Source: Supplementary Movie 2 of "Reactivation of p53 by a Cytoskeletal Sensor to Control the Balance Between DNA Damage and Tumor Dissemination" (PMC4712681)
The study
The authors use human melanoma cell lines on and in collagen, and tumours in mice, to ask how actomyosin contractility, oxidative stress and the DNA damage response relate to the way cancer cells migrate. PIG3 is a p53-induced protein with roles in DNA repair and in producing reactive oxygen species.

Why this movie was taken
It shows A375P human melanoma cells stably transfected with shRNA against PIG3, seeded on atelopeptide bovine collagen I; a companion movie shows cells with control shRNA. Time-lapse with a 10x objective, single panel: a grey transmitted-light image with a green overlay. The legend does not say what the green is; it may be a fluorescent reporter carried with the shRNA, but this is unsure. The printed clock runs from 00:00:00 to 19:00:00, apparently hours:minutes:seconds; distinct images are probably about 10 min apart. Scale bar 20 µm.

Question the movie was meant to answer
What shapes do cells with reduced PIG3 take on collagen, and how do they behave over time?

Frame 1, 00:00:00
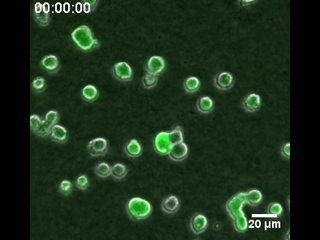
These A375P melanoma cells sit on a collagen I matrix, where shape depends on the balance between adhesion and actomyosin tension. In other work, melanoma cells with high ROCK-driven myosin II activity stay rounded, bleb and move in an amoeboid way, while A375P is a less contractile, more elongated line (PMC4651903). The same laboratory reports that reactive oxygen species made by PIG3, a p53 target, suppress Rho-GTP through ARHGAP5 (PMC4905421). Depleting PIG3 is therefore predicted to release contractility and push these cells toward the rounded form.

At the start nearly all cells are rounded and mostly about 10-18 µm across, with no long, spindle-shaped protrusions. A few have lobed edges or a single bud, probably cortical blebs, and some touch in pairs, small clusters or a bent chain. In the companion control movie most A375P cells already carry long, thin processes at the same clock time. This fits high cortical tension in the knockdown, but recently seeded cells that have not yet spread would look the same, so persistence over hours matters. The fluorescent signal varies strongly between cells; if it reports the shRNA vector, expression is uneven, but it does not measure PIG3 itself.

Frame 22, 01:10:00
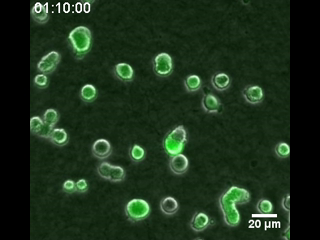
The cells remain mostly rounded, but they are not passive: over 70 minutes they tighten their contacts with neighbours, climb over each other, and one begins to spread. Two touching cells at lower left lose most of the notch that separated them by about 50 minutes, and the round cell at the end of the bent chain is drawn in against the chain. A dim, lobed cell beside the upper central cell slips out of sight against it by 30 minutes, leaving one profile. Such a disappearance points to overlap, so adhesion and stacking probably both act here, though the movie labels no junction protein.

One cell right of centre grows thin, phase-dark processes on opposite sides from about 50 minutes and loses part of its halo, so it is flattening onto the collagen, probably through actin-driven protrusion. Another, near the left edge, elongates abruptly between 30 and 40 minutes to a two-lobed body; early division cannot be excluded. Elsewhere, a lobed cell becomes smooth and round, either because its blebs were transient or because it is rounding for mitosis. One spreading cell is too few to link to PIG3 loss.

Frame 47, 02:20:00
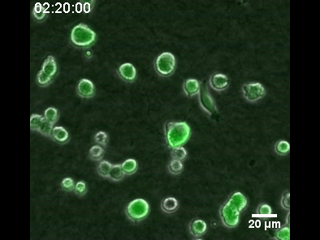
Two of the rounded cells were in mitosis: the smooth, weakly fluorescent cell below the brightest cell divides between 01:20 and 01:30, and a similar one to its left between 01:40 and 01:50. Each gives two similar daughters, about 11 µm across from a roughly 14 µm parent, as expected when volume is halved. This adds mitotic rounding to the earlier explanations for round shape, and shows these cells still complete division. The daughters stay touching, and had not spread by 02:20.

The spreading cell becomes a spindle about 30 µm long with tapered ends and little halo, so it has taken an elongated, mesenchymal-like form, probably by protrusion and adhesion to collagen. It remains the exception.

Other cells move while compact. One small round cell travels about 12 µm, mostly after 02:00, and docks against a neighbouring pair; the brightest cell slides across its dim partner, and the bent chain shortens into a compact cluster. Active adhesion and contractility are likely, but passive drift could help the small cell.

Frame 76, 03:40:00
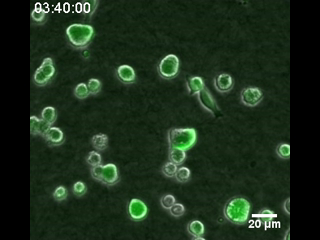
Proliferation continues: two more smooth, round cells divide, the unattached cell at upper left between 03:20 and 03:30 and the nearly non-fluorescent one at bottom centre between 03:30 and 03:40. In each, the two similar daughters together cover 1.2-1.3 times the parent's area, as expected when one sphere becomes two of half its volume. Reduced PIG3 has therefore not halted mitosis in these cells, and mitotic rounding again explains part of the round population.

The other rounded cells rearrange contacts rather than spread. The small bright cell that docked at lower left slides over the neighbouring pair from about 02:40, leaving one large bright profile beside a dim cell; stacking is likely, though fusion cannot be excluded. A dim cell emerges from under the brightest cell between 02:50 and 03:20 and displaces the daughters below. At lower right, the former bent chain, now a two-lobed body about 27 µm long, rounds into a 20 µm disc. Several cells went into it, so the disc is probably a compacted stack drawn together by cell-cell adhesion and cortical tension.

The spindle persists, so its elongation is stable over this interval. The compact cell at its tip turns angular with short dark processes, perhaps beginning to adhere and spread.

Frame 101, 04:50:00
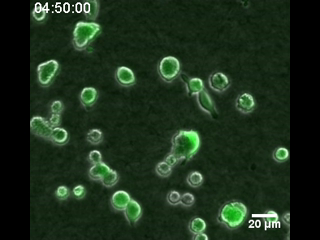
Newborn daughters and older neighbours slide over one another, so one outline often holds more than one cell. At lower left, the dim cell re-emerges beyond its bright partner from 03:50 to 04:20, favouring stacking over fusion. The two non-fluorescent daughters collapse into one profile at 04:00 and separate again by 04:10, a brief overlap. The upper-left daughters close from 04:20 and by 04:50 form one rounded profile; overlap is probable, failed cytokinesis possible. The bright cell at lower left becomes two from 04:00 to 04:20, yet each is about as large as the original, so a hidden neighbour is likelier than mitosis.

Mitosis continues. The cell that emerged from under the brightest one becomes two of about 9 µm between 03:40 and 03:50, and in the left-edge cluster a roughly 12 µm cell becomes two of about 9 µm between 04:20 and 04:30.

Adhesion is slowly gaining ground. The spindle persists, and a dark process lengthens beyond its compact partner, from either cell. Two larger bodies at upper left turn angular, probably as protrusion and traction on collagen begin to deform them. Most cells remain rounded.

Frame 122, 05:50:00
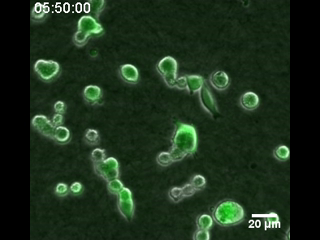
Division and adhesion now run side by side. The clearest mitosis is in the bright pair at lower left: its smooth, roughly 14 µm round cell becomes two similar cells of about 10 µm between 05:00 and 05:10. One daughter slides onto the teardrop-shaped partner, the other bridges to the cluster above. A smaller cell emerges from the large round cell near the spindle by 05:00, probably the one that slipped out of sight there in the first half hour, and becomes two by 05:30; division is likely, though lobing could look similar. The lobed cell right of the spindle loses its bulges by 05:10 and stays a smooth sphere, as cells do when they round up for mitosis.

The brightest cell turns angular and extends a corner process from about 05:30, and the spindle's compact partner becomes triangular, so both are probably gaining collagen adhesions and pulling on them. A third dim cell joins the non-fluorescent pair in a chain.

One angular upper-left body releases a dim round cell, so overlap, rather than traction alone, explained part of its earlier shape. Most cells stay rounded.

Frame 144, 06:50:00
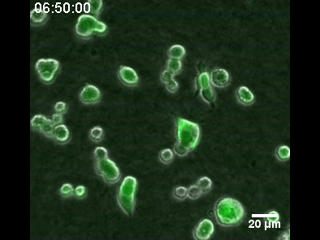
Division continues, and adhesion now reshapes more cells. The round cell right of the spindle elongates by 06:00, cleaves into two roughly 10 µm daughters by 06:20, then the pair draws back into one oval outline by 06:50. Its order and similar daughters fit mitosis; the re-closure is probably overlap, though a regressing furrow would look similar. The large cell of the neighbouring chain lengthens and becomes two by 06:50, by division or unstacking.

The spindle's triangular partner narrows from 06:20 and sends dark processes past both ends, so it is probably switching to an elongated, collagen-attached form. The spindle's free tip meanwhile retracts several micrometres while its partner overlaps its other end, so elongation is adjustable rather than fixed.

The brightest cell sharpens into a wedge with fine corner processes, suggesting traction between adhesions. The daughter bridging the teardrop to the cluster is gone by 06:00, probably pulled onto one side. Most other cells remain compact.

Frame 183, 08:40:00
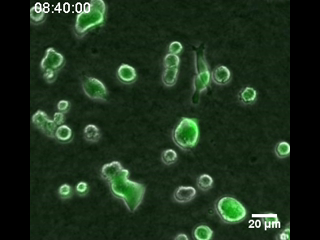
Adhesion now gains on rounding in a minority of cells, but it stays reversible. The two crossed spindles slide over each other and stretch dark processes along the collagen, together spanning about 45 µm at 08:40, so the elongated form persists, probably through actin protrusion and traction. The teardrop cell opens from about 08:00 into a broad triangular fan with a thin edge that lacks a halo, which suggests a flat, lamellipodium-like sheet. The upper-left profile left by the reunited daughters tapers by 07:20, shortens by 07:40, then elongates along a new diagonal axis by 08:20, as if early adhesions failed and new ones held.

The brightest cell goes the other way: its fine processes retract and its wedge blunts by 08:00, probably as adhesions release and cortical tension rounds it.

Division goes on within the clusters. The large round cell topping the upper central chain becomes two smaller ones between 07:00 and 07:10, and the lowest lobe of the upper-left trio becomes two by 07:30; both are probable mitoses. Sister cells keep closing up: the chain's new pair is one profile by 08:20, and the two non-fluorescent daughters become one oval by 08:40, probably by overlap. The small dim cell at left goes on blebbing, as it has since its birth.

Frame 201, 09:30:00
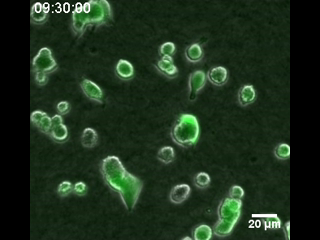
Elongation proves quickly reversible. The crossed spindles hold their shape to 08:50, then part by 09:00. The upper cell shortens to an oval and by 09:10 is compact and haloed, about 13 µm across, with only a thin dark process left by 09:30. The lower one stays a teardrop held by a dark foot. Collapse within about 20 minutes suggests adhesions released under remaining actomyosin tension; in HeLa cells, partial loss of adhesion is enough to trigger ROCK-dependent rounding within about 15 minutes (PMC10165398).

Other cells stay anchored: the fan's tip stays drawn out on the collagen, the diagonal profile slims into a spindle, and the large cell at the top edge sends out fine processes by 09:30.

The 20 µm disc at lower right, formed from the bent chain, bends and shows a rounded cell in its upper part by 09:20, then frees an 11 µm round cell by 09:30, by division or unstacking. In the upper central chain the middle round cell probably divides between 08:40 and 08:50. The brightest cell is now a crescent around a dim, granular round neighbour, so overlap probably explains part of its earlier blunting; engulfment cannot be excluded.

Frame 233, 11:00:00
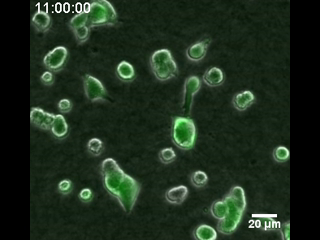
Protrusion resumes in the cells that had collapsed. The teardrop cell, one of the former crossed spindles, pushes its dark foot out from about 10:10 by roughly 12 µm, reaching the brightest cell by 11:00 while its rounded body narrows and stays almost in place. Leading-edge actin growth and new adhesions probably outpace contraction of the rear. Its former partner extends a ragged process at 09:40, withdraws it by 10:00 and regrows it from 10:40, so loss of elongation had not ended its ability to protrude. The diagonal profile shortens and widens into a triangle, with a new foot by 11:00.

Compact behaviour continues beside this. The upper central chain closes into one body, probably by stacking. The small profile far to the right, where the daughters of the 06:20 division had drawn together, ripples and becomes two-lobed by 11:00; two sisters shifting against each other explain this most simply. At lower right, a second small cell appears beside the freed one at 09:40, so one rounded cell there has probably divided, and a larger round cell emerges from the cluster's flank from 10:20, favouring overlap.

The brightest cell's fluorescence spreads across its granular neighbour from about 10:00; overlap is likeliest, though fusion or engulfment remains possible.

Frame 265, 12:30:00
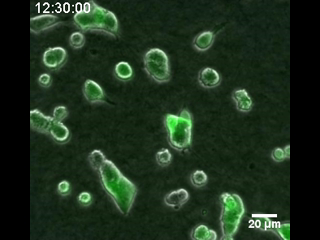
Protrusion now turns into translocation. The teardrop cell holds its foot against the brightest cell, then between 11:10 and 11:30 its rounded body jumps about 20 µm along it and docks there, leaving only a thin tail at 11:20. Such a fast recoil after slow extension suggests that rear adhesions let go and actomyosin pulled the body forward. Its former partner regrows a roughly 15 µm dark process and advances about 10 µm behind it. The diagonal profile loses its upper corner by 12:10 but keeps its foot, while the top-left round cell flattens into a spindle by 12:30.

At the right edge, a smooth 12 µm cell elongates at 12:10 and becomes two smaller ones by 12:20, probably by mitosis. The two-lobed sister pair nearby draws into one round outline by 11:30, then becomes lobed again by 12:20, so the sisters are probably rolling over each other, with blebbing roughening their edges.

At lower right, the flanking cell stretches outward by 11:40, then is probably drawn back onto the cluster by 12:10. A sharp border now separates the brightest cell's wedge from its round neighbour, making fusion less likely.

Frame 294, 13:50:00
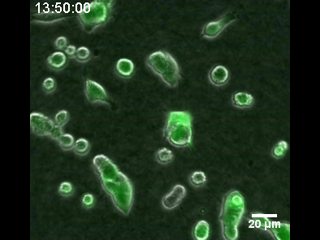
Elongated cells now consolidate polarity while rounded ones keep dividing. The teardrop at upper right, the former partner in the crossed spindles, widens its thin process into a broad, faintly fluorescent foot and advances roughly 12 µm in its direction, lengthening to about 30 µm; protrusion probably leads while actomyosin pulls the body after it. The diagonal profile regrows a fine upper process by 13:30, and the upper central body, compact for hours, tapers by 13:00 before broadening raggedly.

The cell docked on the brightest one disappears beneath or over it by 13:00, so this profile probably holds three cells. The brightest cell spreads a flat, square-edged sheet beyond its still-outlined round neighbour, again favouring overlap over fusion. The fan draws in its side corner as its dim partner slides onto it.

In the left-edge cluster, a rounded cell of about 11 µm slides out from the end cell between 12:40 and 13:00. It parts slowly and without a furrow, so unstacking is likelier than mitosis. The upper-left pair separates by 13:00, probably also by unstacking, and one member becomes two smaller cells between 13:40 and 13:50, a likely division. At right, the sister pair shows a clear border at 13:20, then overlaps again.

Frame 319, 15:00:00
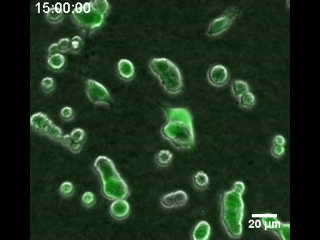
Rounding gains the upper hand again, mainly as cells enter mitosis. The fan's drawn-out tip retracts from 14:00, and by 14:20 it is a smooth sphere of about 14 µm touching its old partners. It stays that way to 15:00, which fits mitotic rounding, though simple de-adhesion under cortical tension is possible. The top-left spindle rounds up between 14:40 and 14:50 and at once shows a dark central bar, probably a metaphase plate, so a spread cell can leave the collagen within about ten minutes to divide. The upper central body extends a tail by 14:10 but withdraws it by 15:00.

Two cells probably divide: one in the left-edge cluster, which shows a bar across its centre at 14:10 and becomes two by 14:30, and one at the end of the upper-left group, which becomes two by 14:40. The lobed profile at right opens into two cells of about 12 µm by 14:50, covering up to twice its smallest earlier area. A division would add only about a quarter, so the sisters born at 06:20 are most likely sliding apart.

Elongation persists elsewhere: the upper-right teardrop advances about 6 µm, and the brightest cell grows a second anchoring process while its neighbour bulges sideways.

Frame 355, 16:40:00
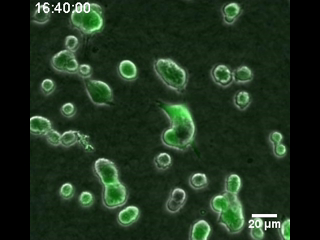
Mitosis now accounts for more of the rounding, and one division looks abnormal. The sphere formed from the fan's tip cleaves at 15:40, so its retraction was probably mitotic rounding; its daughters close up again by 16:30. The rounded former spindle at top left divides between 15:10 and 15:20. In the upper-left cluster, a round cell with a faint central bar at 16:00, perhaps a metaphase plate, becomes two of about 9 µm by 16:10. The smooth 16 µm cell at upper right becomes three cells by 15:20, which suggests tripolar mitosis, but by 16:40 they form one lobed body. Furrow regression would leave a multinucleate cell, though stacking is possible, since ordinary sister pairs here also draw together. One such cell cannot be tied to PIG3 loss.

One small cell in the left-edge chain breaks into granular fragments between 15:10 and 15:30 that never reassemble, so it probably died by apoptosis.

Adhesion stays reversible: the diagonal profile grows a third foot by 15:30 and withdraws it by 16:20, while the upper-right teardrop gradually loses its process and rounds up. The brightest cell instead lengthens its lower process.

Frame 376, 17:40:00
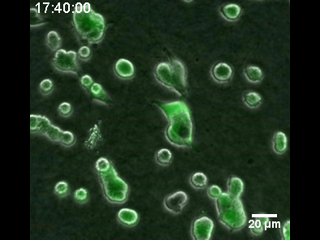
Mitosis now shows that the diagonal profile was more than one cell. A round cell about 12 µm across bulges up on it by 17:00, and between 17:10 and 17:20 becomes two daughters of about 9 µm, while a slim, foot-bearing body stays attached to the collagen beneath them. The two cells are probably the sisters born at upper left at 03:30, which closed into one outline by 04:50 and stayed together, so that reunion was overlap and not failed cytokinesis. If so, this sister divided about 14 hours after its birth. At lower right, a bright cell of about 13 µm on the cluster's flank becomes two by 17:00, also a likely division.

Protrusion resumes in the upper central body, which grows fine upper processes and a lower tip and becomes cleft by 17:40, perhaps revealing two overlapping cells. The tripolar candidate's products are a single smooth, round outline by 17:30. The brightest cell retracts most of its lower process, so attachment remains reversible.

The small cell beside the upper-left cluster, born at 16:10, crosses over it and emerges on the far side by 17:10, using neighbours as substrate. The fragmented cell detaches from its chain and stays granular, supporting death.

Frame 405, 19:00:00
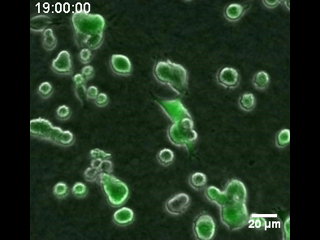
Three probable mitoses mark the end, and one settles an old question. The dim round neighbour lying on the brightest cell shows a bar-like division of its disc at 18:40 and is two cells of about 9 µm by 18:50. It was therefore a living, overlapping cell, not fused or engulfed. In the former diagonal profile, the stretched body rounds up by 18:20 and divides between 18:30 and 18:40, a little over an hour after its sister, so two cells had travelled as one outline for about 13 hours. One of the first sister's daughters has extended a foot since 17:50 and slims, so a cell can begin to spread within about half an hour of its birth. At lower left, a round cell emerges at the teardrop's tip and becomes two by 18:30; the dead cell's fragments drift against them.

Adhesion remains reversible: the upper central body loses its long processes, while the brightest cell regrows its lower one.

After 19 hours most cells are still compact, so slow initial spreading alone cannot explain it. In the companion control movie most cells still carry long processes at this time. Sustained cortical tension after PIG3 loss is a likely reason, with mitosis and weak adhesion contributing, but one field of each cannot separate them.

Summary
A375P cell shape on collagen reflects a contest between cortical actomyosin tension, which probably keeps cells round, and actin protrusion with adhesion, which stretches them. Tension or weak adhesion prevailed in most cells for 19 hours. A minority spread: the first spindle formed by 02:20, a fan opened from about 08:00, and the brightest cell ended with two anchoring processes. These shapes were reversible. One crossed spindle collapsed within about 20 minutes (08:50-09:10), while its partner extended a slow foot from 10:10 and its body then jumped forward (11:10-11:30).

Mitosis, first seen at 01:20-01:50 and last at 18:30-18:50, explains part of the rounding, including the collapse of the top-left spindle at 14:50 and probably the fan's tip at 14:20. Sister cells often closed into one outline after dividing and slid over one another, so many single bodies were pairs or stacks. One small cell fragmented at 15:10-15:30, probably by apoptosis. Neither tension, adhesion nor PIG3 was measured, so these mechanisms are inferred from shape and motion.

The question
With PIG3 shRNA, most cells are rounded or compact, singly or in clusters, and remain so at 00:00, 04:50, 09:30, 13:50 and 19:00. Some have lobed, bleb-like edges. A minority become spindles, teardrops or fans, usually reverting within hours. The cells divide, pile up, extend and retract processes, and occasionally translocate.

The control movie looks very different. From 00:00 most control cells are spindle-shaped or branched, with thin processes tens of micrometres long, and they regain them after rounding in a cluster around 08:20. Averaged over 19 hours, the area-weighted circularity of cells and clusters is 0.70 with PIG3 shRNA and 0.38 in control (ranges 0.48-0.84 and 0.25-0.50). Control cells also round to divide, and one isolated bright control cell never spreads, so rounding itself is not unique to the knockdown.

The comparison therefore supports PIG3 loss holding these normally elongated cells round. The same laboratory reports that PIG3-derived reactive oxygen species suppress Rho through ARHGAP5 (PMC4905421), so released contractility is the likely route. The limits are one field per condition, no measure of knockdown or myosin activity, unequal cell density, and weak adhesion as another possible cause.

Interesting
Sister cells reunite after division. The pair born at upper left at 03:30 became one outline by 04:50 and spread and moved as one until its members divided at 17:10-17:20 and 18:30-18:40, about 14 and 15 hours after birth. The pair born at right at 06:20 closed by 07:00 and parted by 14:50. Confidence is fairly high for the lineages, lower for the cause. A control pair also closed up (16:00-16:20), so it need not depend on PIG3. Membrane and histone labels, and blocking cadherins, would test whether cell-cell adhesion outcompetes collagen.

One division may have failed. The smooth upper-right cell became three by 15:20, one lobed body by 16:40, and is a single smooth, round body from 17:30 to 19:00, nearly as large as its parent. Tripolar mitosis with furrow regression could make a multinucleate cell. Confidence is low, because stacking is common here and this is one cell. Histone and tubulin reporters in control and knockdown cells would show whether it recurs.

Slow extension was followed by sudden rear recoil (11:10-11:30), suggesting adhesion release under stored tension. Confidence is moderate for the motion, low for the mechanism. Faster imaging with paxillin and myosin reporters, traction microscopy and ROCK inhibition would test it.

